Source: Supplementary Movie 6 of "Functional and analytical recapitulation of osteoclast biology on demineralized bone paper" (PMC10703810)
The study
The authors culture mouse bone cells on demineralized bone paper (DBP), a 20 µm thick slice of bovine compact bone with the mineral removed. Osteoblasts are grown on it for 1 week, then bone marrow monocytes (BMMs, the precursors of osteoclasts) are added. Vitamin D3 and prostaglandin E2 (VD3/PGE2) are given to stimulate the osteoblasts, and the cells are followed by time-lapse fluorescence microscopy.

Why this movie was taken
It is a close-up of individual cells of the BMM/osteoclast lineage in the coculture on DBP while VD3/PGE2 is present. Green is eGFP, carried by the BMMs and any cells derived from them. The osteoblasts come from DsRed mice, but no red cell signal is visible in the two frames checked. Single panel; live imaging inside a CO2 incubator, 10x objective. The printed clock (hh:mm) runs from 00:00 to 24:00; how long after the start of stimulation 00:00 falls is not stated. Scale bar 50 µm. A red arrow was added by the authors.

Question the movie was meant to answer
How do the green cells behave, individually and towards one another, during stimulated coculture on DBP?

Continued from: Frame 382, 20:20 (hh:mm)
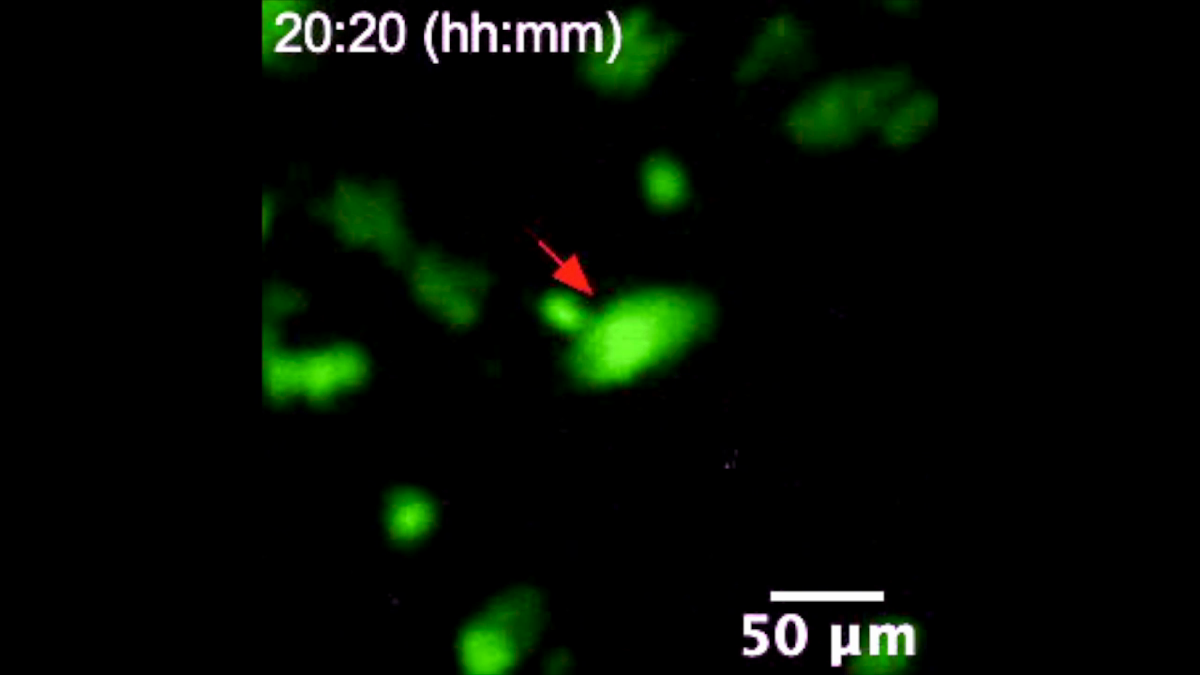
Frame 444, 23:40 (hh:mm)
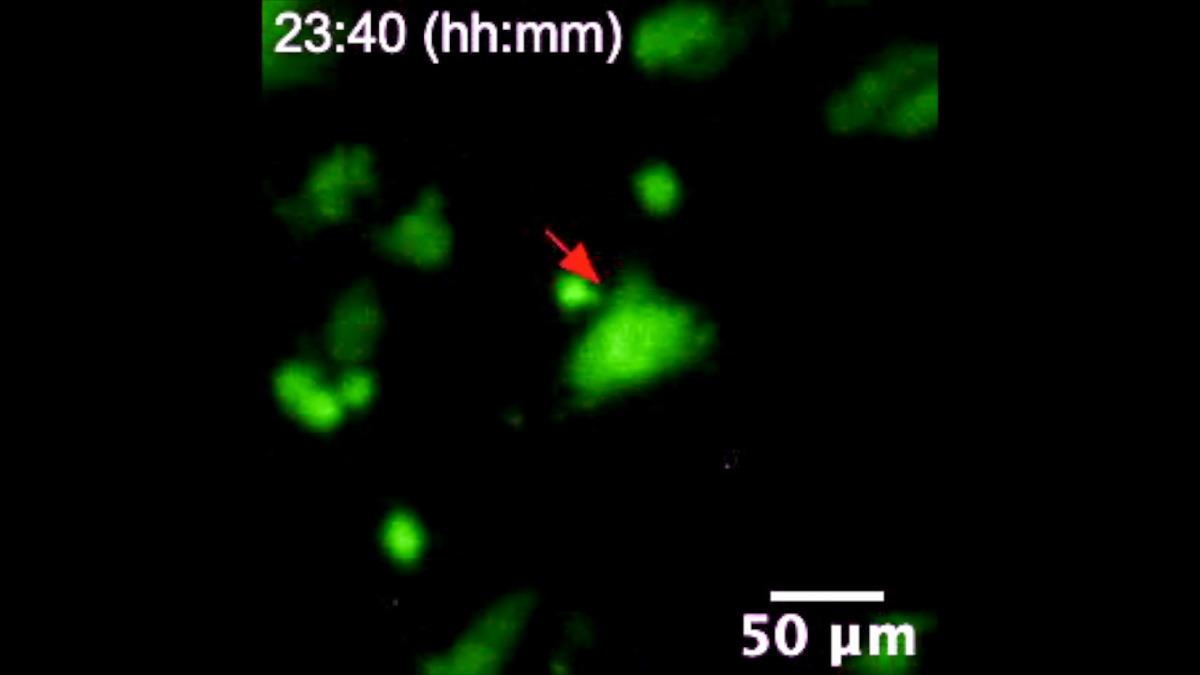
The small edge body acts as an independent precursor that repeatedly visits the merged cell without joining it. Its neck breaks by 20:40, and at 21:00–21:20 it is round and about 15 µm clear. It docks on the same flank again by 21:40, and by 22:00 a similar bright body lies over the merged cell. That body is at the opposite end by 22:20, roughly 45 µm away, and back on the original side by 22:40, where it stays to 23:40. The merged cell with the body aboard holds about one small cell's worth of eGFP more than the merged cell alone, and this sum stays nearly constant. One cell crawling back and forth across its partner, at 2 µm per minute or more, fits best, though identity is inferred across 20-minute gaps.

With the body clear, the merged cell is fairly even and still carries as much eGFP as at 12:20, when its third partner seemed to join. The rider's departure therefore need not undo that candidate, although slow eGFP synthesis could hide a loss. The main body spreads from an oval into a ragged-edged triangle, probably through actin-driven protrusion.

The two dim neighbours press into one outline at 21:20, then separate by 22:00. The bright row, despite smoothing, resolves into distinct lobes by 23:00, again favouring reversible adhesion.

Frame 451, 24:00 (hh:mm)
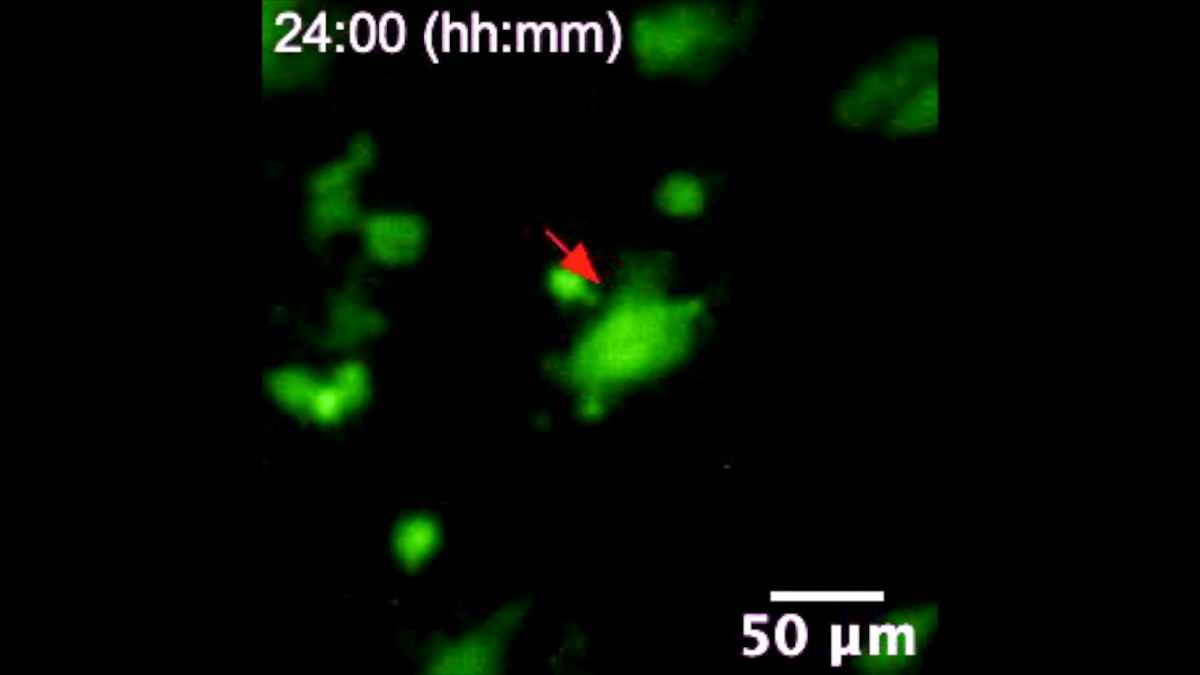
The merged cell ends the movie spreading in several directions at once, and the small edge precursor still has not joined it. In 20 minutes its triangular outline breaks up into a dim, fan-like sheet about 25 µm wide, a sharper corner, a faint side process and a knob roughly 10 µm across. Actin-driven protrusion alongside local retraction would probably produce this, although the knob could be another small cell emerging from beneath or above. The eGFP is brightest centrally and grades smoothly outward, as expected if one shared cytoplasm thins toward its margins. The edge precursor keeps its round body and points a short tail at the larger cell.

The two dim neighbours close their gap and touch at a corner, while the bright row overlaps into a V.

Over 24 hours, the first pair and the drawn-in migrating precursor remain the best fusion candidates; most other contacts proved reversible. Proof would need nuclear counts or two-label cytoplasmic mixing, and resorption was not tested here.

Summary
Osteoblasts treated with VD3/PGE2 are known from other work to raise RANKL and lower OPG, pushing monocytes to become precursors that fuse into osteoclasts. Here the eGFP precursors kept moving, touching and parting throughout. After a failed approach at 00:20–00:40, a spindle-shaped and a broad precursor linked through a thin process by 02:40, lost the link by 03:00 and rebuilt it by 04:20. The link then held while it was stretched at 05:00. Their junction widened by 06:20, and by 08:40 they formed one smooth body about 65 µm long. A third precursor connected by a strand at 09:40 and was drawn in by 10:40–11:20, probably through actomyosin contraction. A dim precursor seemed to join by 12:00, but this stays unsettled: a compact bright body then stayed distinct over the merged cell for hours, and one left its edge from 18:40, was clear by 21:00, docked again at 21:40 and crossed over it. Yet the merged cell without this rider held as much eGFP at 21:20 as at 12:20. The merged cell rounded up by 20:20, then spread protrusions in several directions by 24:00. Most other precursors, including the bright cluster and the three-cell chain, touched reversibly, and one round cell probably died at 11:40–12:00.

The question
The movie answers this partly. It clearly shows that individual precursors migrate, round up, spread and extend processes, and that they repeatedly sample neighbours; most contacts end in separation (01:20, 04:40, 16:00, 21:20). It also shows a few contacts progressing to a lasting shared body: the first pair (02:40, 05:20, 06:20, 08:40) and the drawn-in migrating precursor (09:40–11:20). These are probably fusions, but both partners carry eGFP and neither nuclei nor membranes are marked, so tight apposition remains possible. Without an unstimulated control, the behaviour cannot be attributed to VD3/PGE2, and neither osteoclast identity nor resorption was tested.

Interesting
First, the eventual partners lost their visible link and then re-engaged (03:00–04:20). A retained fine tether or local attraction could make fusion selective. I am fairly sure of the re-engagement, but not of its cause. Membrane labelling with high-resolution imaging, and tracking many pairs against randomized paths, would test this.

Second, merging bodies first joined through a narrow process that later thickened (05:00–06:20; 09:40–10:40). Cytoplasm, perhaps with nuclei, may travel through it. In human osteoclast cultures only about 7% of fusions started at tube-like tips, against 45% at broad contacts (PMC6221100), so both events following this route here is notable, though the first pair broadened its contact before its waist disappeared. The sequence is clear; the transport is a guess. Mixing eGFP precursors with precursors of another label, plus a nuclear marker and actomyosin inhibitors, would test it.

Third, small bright cells seem to ride on the merged cell without joining it (10:00–11:20; 18:40–24:00). In the same human cultures about 5% of fusions began with one cell on top of the other (PMC6221100), so riding could precede fusion. These riders may instead lack fusion competence, or some could be fragments budding from the merged cell. I am confident about the cell that docked and left by 11:20, moderately so about the later one. Confocal z-stacks with nuclear and DC-STAMP reporters would distinguish riders from buds and test their competence.

